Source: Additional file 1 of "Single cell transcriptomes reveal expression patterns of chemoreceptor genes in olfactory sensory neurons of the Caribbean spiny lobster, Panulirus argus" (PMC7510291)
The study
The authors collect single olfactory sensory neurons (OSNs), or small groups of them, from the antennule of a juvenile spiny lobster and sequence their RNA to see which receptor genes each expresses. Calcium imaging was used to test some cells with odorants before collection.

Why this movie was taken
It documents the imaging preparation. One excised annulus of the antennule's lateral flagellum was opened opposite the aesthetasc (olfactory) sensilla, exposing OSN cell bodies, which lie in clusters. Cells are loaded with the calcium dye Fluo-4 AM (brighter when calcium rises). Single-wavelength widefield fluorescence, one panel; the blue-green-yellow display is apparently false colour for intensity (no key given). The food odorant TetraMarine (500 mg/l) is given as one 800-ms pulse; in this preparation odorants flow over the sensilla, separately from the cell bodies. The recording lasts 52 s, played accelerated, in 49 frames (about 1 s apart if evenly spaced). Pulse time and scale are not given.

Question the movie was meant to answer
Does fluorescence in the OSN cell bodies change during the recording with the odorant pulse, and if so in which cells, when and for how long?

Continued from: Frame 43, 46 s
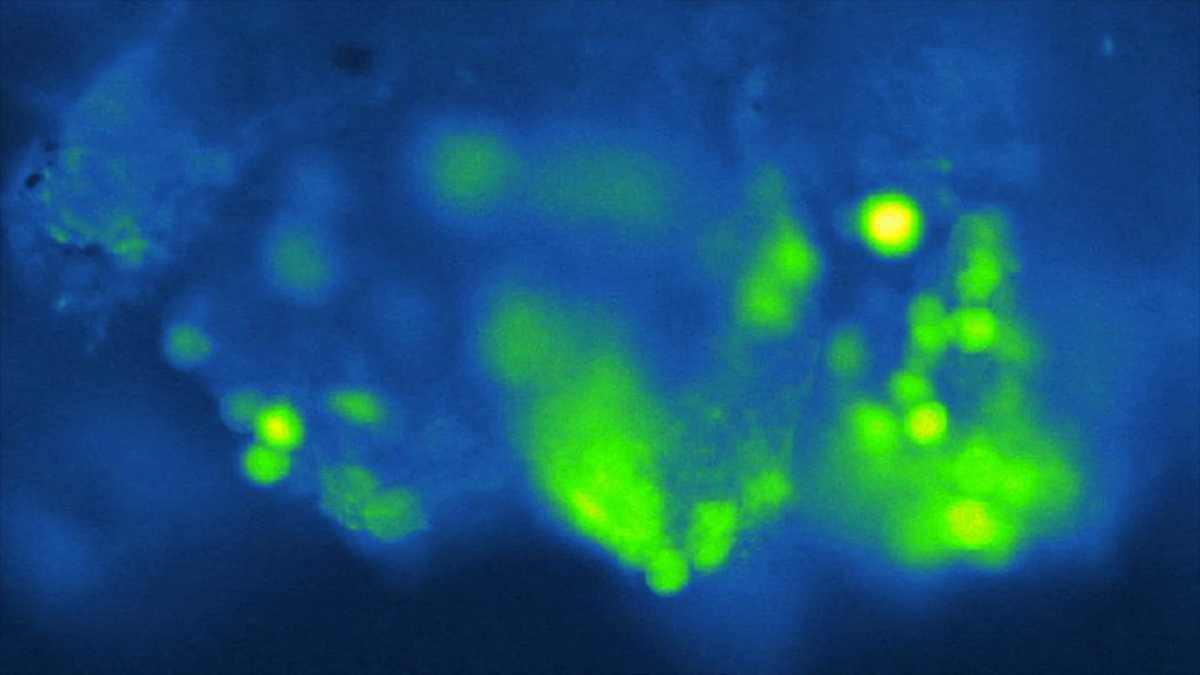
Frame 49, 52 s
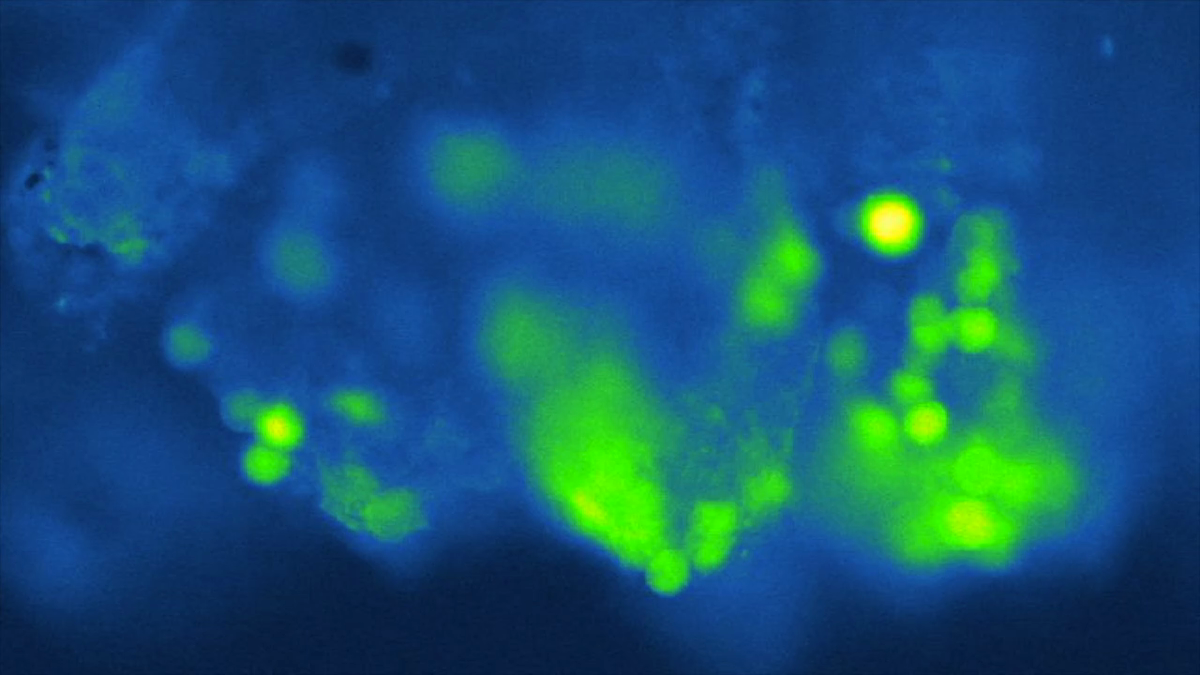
The OSNs end the recording partly recovered, and two cells change noticeably in the last seconds. The round cell below the brightest soma, raised since about 16 s, loses more than half of its remaining elevation between 46 and 52 s, while the small soma touching it keeps about 85% of its peak. The first active cell, at the tissue edge, falls to about a quarter of its rise by 51 s and then jumps again in the final frame, with no neighbour joining. Its third lone event strengthens the view that this cell is spontaneously active, although its course after 52 s is unseen.

Over the 52 s, most visible OSNs raised their calcium together from about 14–16 s, peaked mainly between 21 and 30 s, and typically kept about half of the rise at the end. Such a broad response suits TetraMarine, a complex food mixture that activates most lobster OSNs in other recordings (PMC3615998), also in juveniles (PMC12991211). Because the pulse time is not given, the cause remains an inference. A repeat pulse evoking rises in the same cells, with a flow-switch control lacking odorant, would test it.

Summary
Lobster OSNs detect odorants on dendrites inside the aesthetascs. From other work, receptor channels depolarise the cell, and calcium enters the soma, probably largely through voltage-gated channels; Fluo-4 reports that rise. Here most somata stayed steady for about 13 s. Two exceptions were probably spontaneous: a brief transient at 2 s in a cell at the tissue edge, and a slow one deep in the central cluster from about 5 s, peaking near 13 s and gone by about 32 s.

The edge cell then jumped at 14 s, and most other visible OSNs followed from 15 to 16 s. The rise appeared in every main cluster, in the small soma touching the round cell below the brightest soma, in that round cell, in the upper member of the bright pair and in two faint, deep somata. Most places peaked between about 21 and 30 s, then declined at different rates. The brightest soma and the lower member of the bright pair did not rise.

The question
Yes, fluorescence changes in most visible OSN somata, although the pulse itself cannot be seen. Roughly three quarters of the stained tissue is above baseline at 16 s and nearly nine-tenths at 20 s; out-of-focus glow enlarges these shares, so responders cannot be counted exactly. A typical responding place keeps about 70% of its rise at 39 s and half at 52 s. The soma touching the round cell keeps about 85%, whereas the edge cell falls to a quarter by 51 s. Steady background, unchanged neighbours and negligible movement argue against an imaging cause. A shared onset favours TetraMarine strongly, because lobster OSNs show little correlated spontaneous activity (PMC3325939) and most respond to this mixture (PMC3615998). Without the pulse time or a control, this remains an inference.

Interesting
1. The responses far outlast an 800-ms pulse, and recovery differs more between cells than onset does. This could mean prolonged firing, slow calcium extrusion or lingering odorant. I am confident of the durations, but not of their cause. Recording spikes alongside calcium, and varying pulse length and washout, would separate these.

2. The edge cell leads the shared rise by about a second and also makes lone rises at 2, 42 and 52 s. It may be a bursting OSN, a type whose odorant response depends on when the odorant arrives in its cycle (PMC7224200). I am sure of the lone events, less so of the cell type. A long recording without odorant, then pulses at different phases, would test it.

3. The lower member of the bright pair stays flat, and fades slightly late on, while the soma touching it responds. It may lack suitable receptors, have lost its dendrite or not be an OSN. I am confident that it shows no rise. The brightest soma is less informative, because its centre is at the top of the display scale. A high-potassium challenge and other odorants would show whether each can respond.

